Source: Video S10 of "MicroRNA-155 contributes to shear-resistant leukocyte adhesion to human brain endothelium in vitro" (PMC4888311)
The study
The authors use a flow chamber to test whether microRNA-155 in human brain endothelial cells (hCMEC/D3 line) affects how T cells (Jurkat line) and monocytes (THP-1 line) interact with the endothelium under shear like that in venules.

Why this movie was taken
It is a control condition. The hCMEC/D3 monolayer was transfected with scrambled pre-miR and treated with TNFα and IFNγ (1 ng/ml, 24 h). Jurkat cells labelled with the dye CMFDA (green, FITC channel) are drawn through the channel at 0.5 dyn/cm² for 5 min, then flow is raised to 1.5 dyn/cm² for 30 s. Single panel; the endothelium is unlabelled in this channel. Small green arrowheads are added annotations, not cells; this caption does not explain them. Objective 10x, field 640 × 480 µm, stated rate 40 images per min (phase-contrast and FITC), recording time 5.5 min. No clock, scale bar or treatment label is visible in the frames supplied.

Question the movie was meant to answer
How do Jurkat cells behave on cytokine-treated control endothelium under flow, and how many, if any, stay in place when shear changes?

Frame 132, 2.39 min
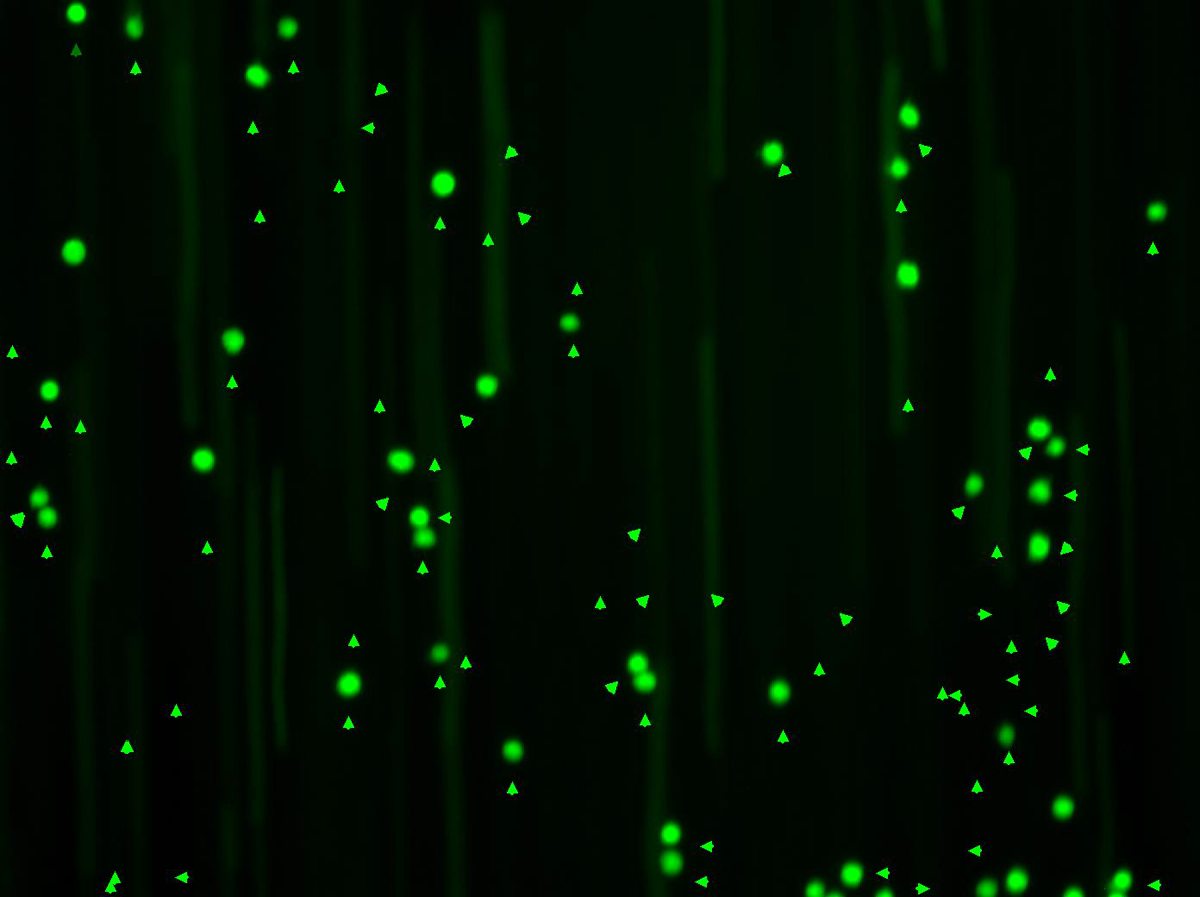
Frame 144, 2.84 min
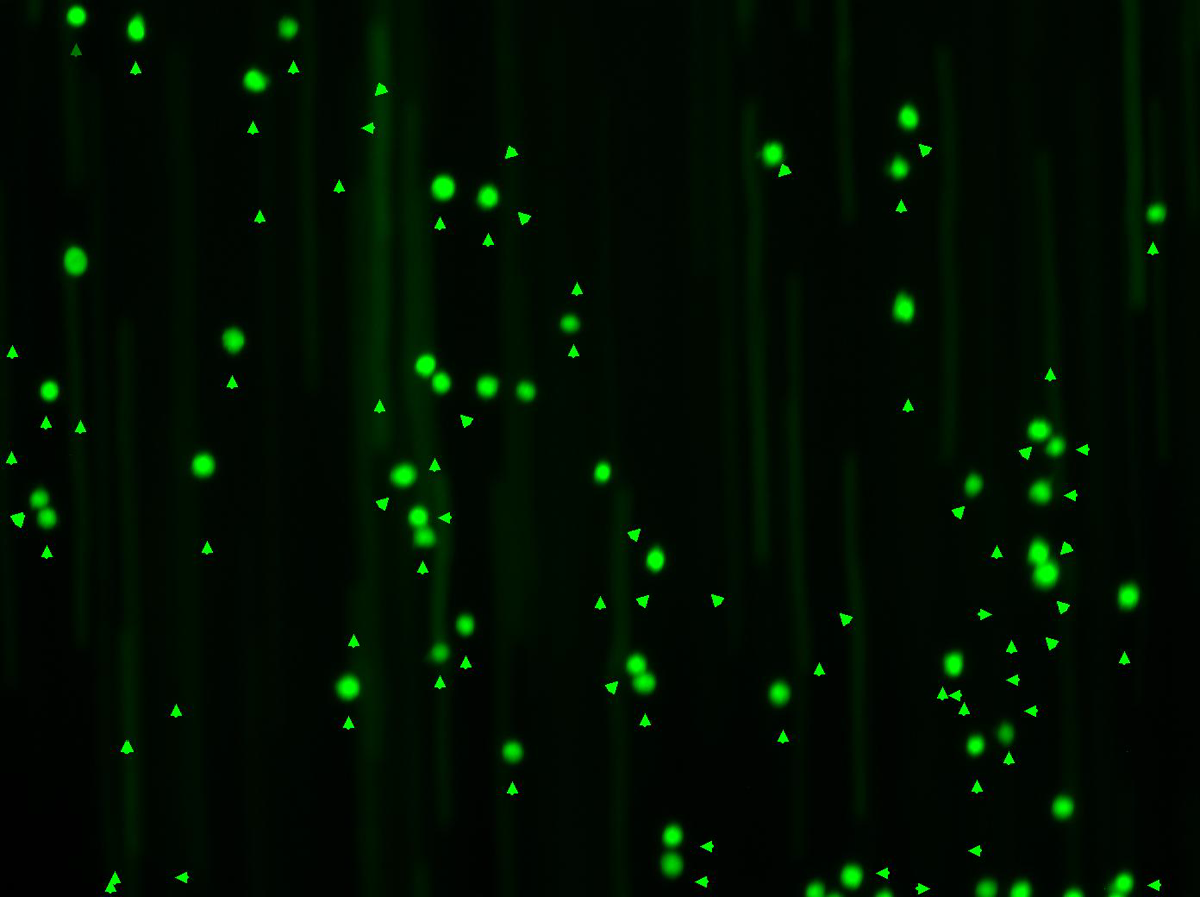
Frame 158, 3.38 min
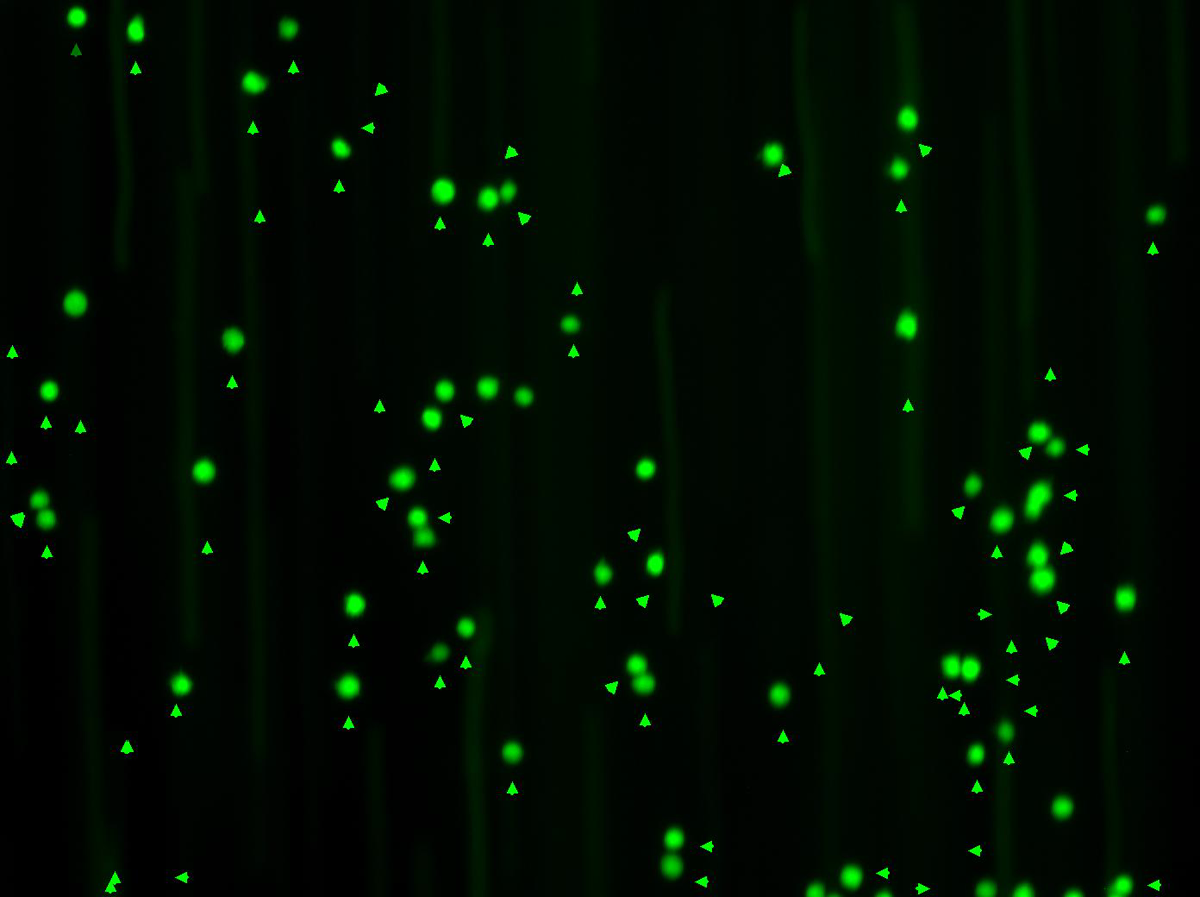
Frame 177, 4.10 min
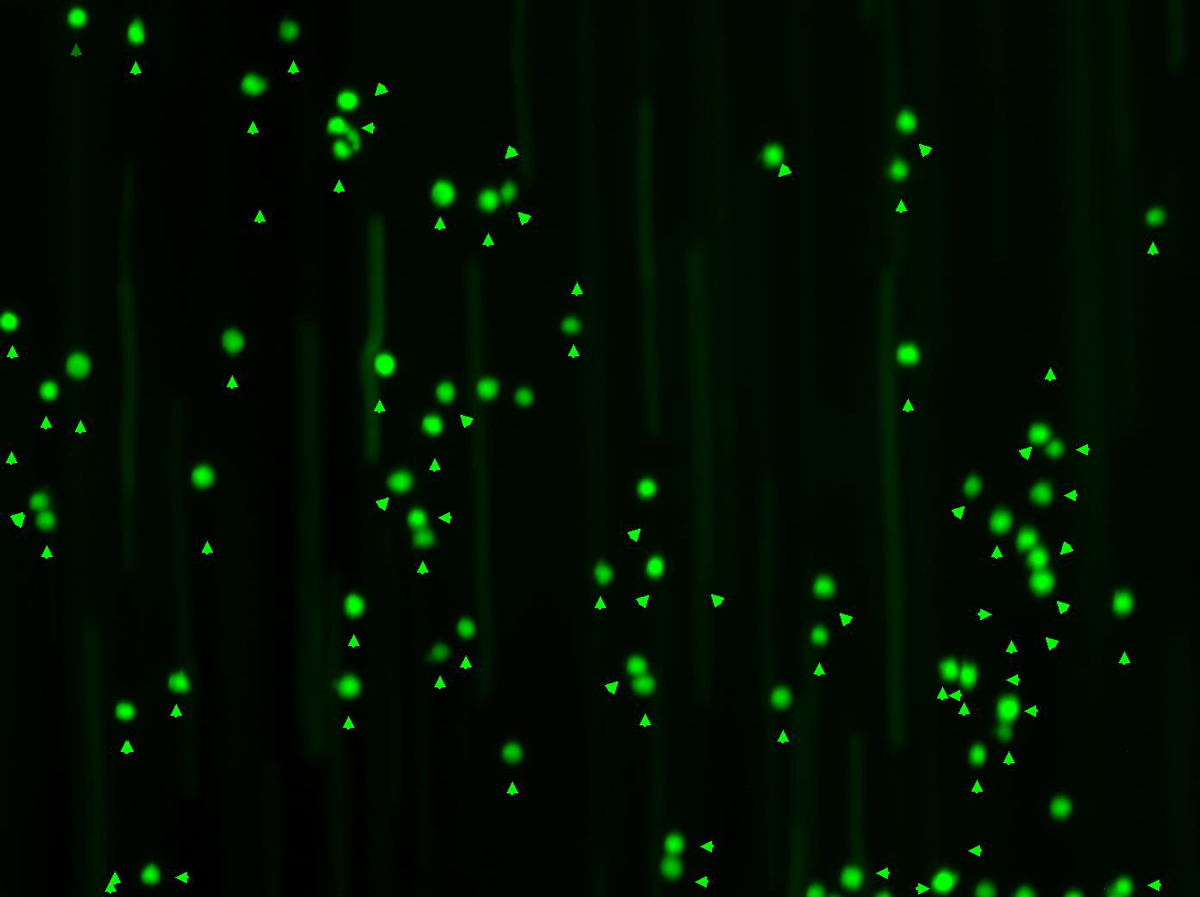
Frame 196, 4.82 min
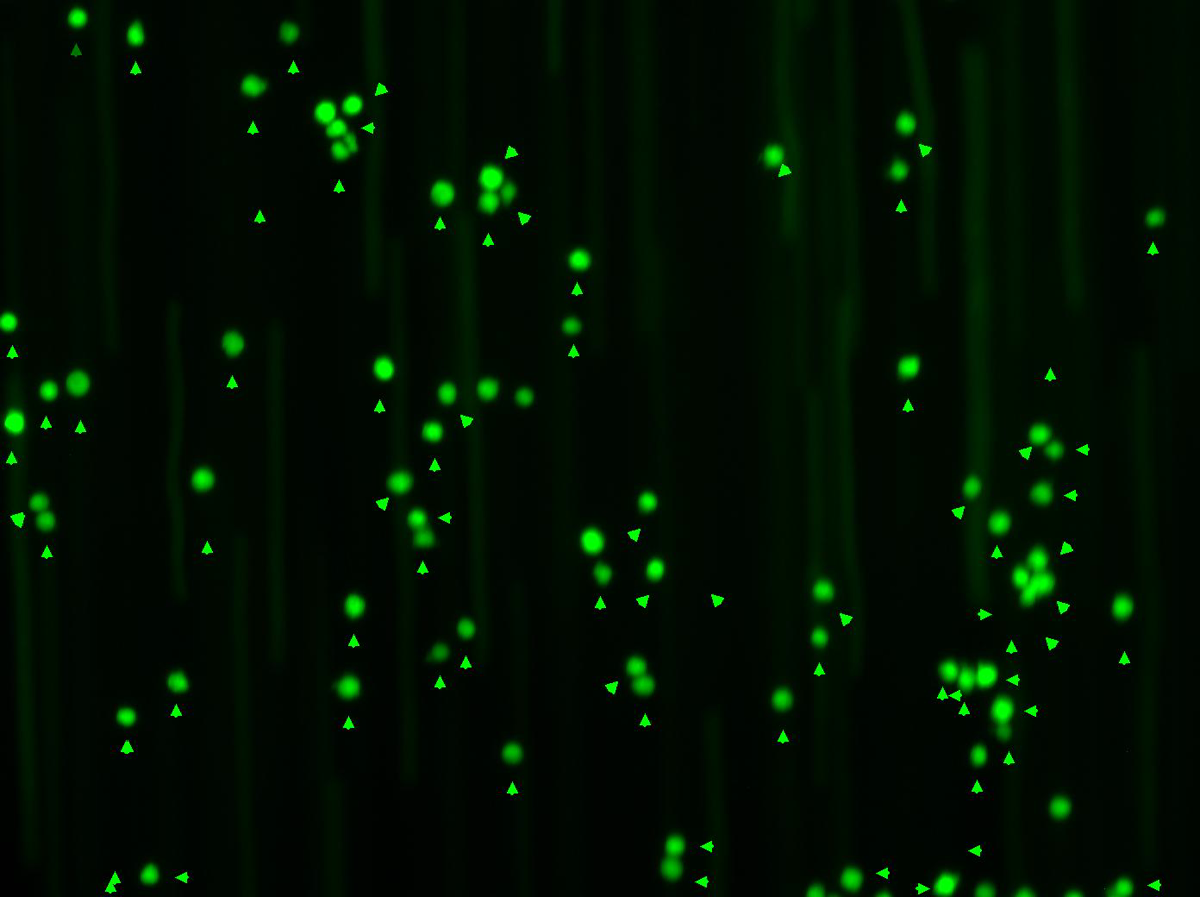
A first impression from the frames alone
A held T cell lets go into a slow, uneven slide for about 2 min, then locks and withstands the flow disturbance. Seen: the cell holds from about 1.86 to 2.20 min, then moves downstream. Between 2.39 and 4.55 min it covers roughly 49 µm, faster at first (about 12 µm from 2.39 to 2.66 min) and with near-pauses (for example 2.81 to 2.96 min). After 4.55 min it shifts only about 1 µm through the beaded-flow episodes. It also drifts a few micrometres sideways and back. Inference: adhesion weakened after initial arrest, then strengthened in steps, as expected if bond turnover or integrin activation varies under one cell or ligand varies along the path. A single cell crossing adhesive and poor endothelium would look similar.

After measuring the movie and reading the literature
A held T cell slips, creeps, then re-arrests
One T cell of 64 tracked cells that had stopped on inflamed brain endothelium let go, crept unevenly about 64 micrometres downstream, then stopped again; the cause is untested, and integrin-based rolling and re-stopping is already known.

What the evidence does not show comes first. The mechanism is untested: the endothelium is invisible here, nothing was blocked, and rolling cannot be told from dragging. Nor did I find the lasting rise in flow needed to say the cell withstood higher shear: streaks of free cells did not lengthen at the end of the movie. 

What is seen is one cell. A captioned Jurkat cell in the upper right slows, then holds with 0.39 um of net movement in frames 117-127. It lets go, its tilted body swings and rounds, and it moves downstream at 2 um per frame, later 0.75 um per frame, stopping near frame 186. It travels 64 um after the hold, a figure unchanged at three detection thresholds. The movement is uneven, but its near-pauses are slow creep. At the stated 40 images per minute the slide lasts about 1.5 minutes, less than the supplied clock suggests.

Drift does not explain it: other cells barely move, and the one other long slider has an unrelated speed profile. A weak correlation with the tiny field-wide median remains unexplained. Passing cells do not predict its steps, although one streak did cross it at the release frame, so a knock as trigger stays possible.

Free cells blur over about 100 um in one exposure, so a cell moving about a micrometre per frame was probably still bonded. VCAM1 knockdown removes most cytokine-induced Jurkat adhesion in this paper (Fig 2), and VLA-4 on VCAM-1 is known to support both rolling and arrest. Slow integrin rolling with re-arrest is the ordinary reading. An unchanging cell crossing patchy endothelium fits equally well. Stepwise strengthening is not shown: speed fell once, then stayed level for 46 frames before the stop.

The full pattern is rare and depends on the rule. With a strict hold it is 1 of 64 tracks here and none in four other movies, two of which have too few tracks to be informative. With a loose hold it is 2 of 64 here and 2 of 72 in a movie captioned THP-1. Weaker events of more than 8 um with re-arrest are 5 of 59 in another captioned Jurkat movie.

The source paper counts end-point cells and describes no motion. By eye an arrowhead sits at this cell's final place, so it may have been counted as firmly adhered despite sliding; that is an inference from one arrowhead. This is a real, well-measured single example of known behaviour.

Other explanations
1) Patchy endothelium under an unchanging cell: the sideways excursion and uneven path fit it equally well; no measurement here speaks against it. About 45%, versus about 40% for a change in the cell's own adhesion; not exclusive. 
2) Knock by a passing cell at release: for, streak signal over the cell at frame 127, the exact release frame, is 15.3, above the cut of 15, and a faint streak is visible. Against, 3 equal or stronger crossings in the hold and 8 in the lock gave no slide, and streak signal does not predict steps (rho 0.003, p=0.98). About 10% as trigger; not excluded for this single event; it cannot explain the whole slide. 
3) Drift, stage or flow change: other cells do not share the displacement; no flow change found by streak length (computed from frame 91). The weak 0.39 correlation with the field median is unexplained. <2% as main cause. 
4) Tracking error: the sole blob in its window until frame 190, steps under 9 px, same result at three thresholds. <1%. 
5) Larger drag on a large cell: 88th percentile of early area, and the other long slider is also large; contributory, n=2, untested. 
6) Active crawling: rounded shape and strictly downstream motion make it unlikely, about 5%.

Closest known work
Nearest opened: PMC3654224 (passages read), a review: VLA-4/VCAM-1 can drive tethering and rolling, and arrest is followed within minutes by strengthening. Same: transient bonds, then stable arrest. Left as new: only this trajectory, one captioned Jurkat cell held, 64 um of creep, re-arrest on hCMEC/D3; no new mechanism. 
PMC3656870 (passages read): THP-1 on VCAM-1 by AFM; tethers proposed to slow and stop cells. Differs: monocytes, AFM, no flow tracks. 
PMC13115945 (opening passages read): VLA-4/VCAM-1 rolling and arrest on activated bEnd.3; melanoma cells. 
PMC5372244 (passages read): same assay and laboratory; end-point adhesion in the passages read. 
Not opened: PMC6527389 (abstract only; T-cell migration downstream on VCAM-1), PMC5113696 (unavailable; post-arrest stalling versus crawling on the blood-brain barrier, possibly closer), Alon 1995 (cited in PMC3654224).

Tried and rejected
Drift and shared speed changes: rejected as main cause. Passing-cell hits as driver of steps: no correlation, but the release frame itself has a crossing. Shear step: beading index too noisy; streak length shows no lasting rise. First tracking included arrowheads and merged blobs; filtered afterwards. Detector thresholds varied: this cell always passes, but counts of weaker events range from 3 to 10 in the main movie and the >20 um count from 1 to 2, so frequencies are rule-dependent. Automatic arrowhead detection failed. Fig S1 picture unavailable. The upstream neighbour's pointed tail in frames 124-131 may be a tether; not pursued. Captions of some supplementary movies conflict with the text; conditions are quoted as captioned.

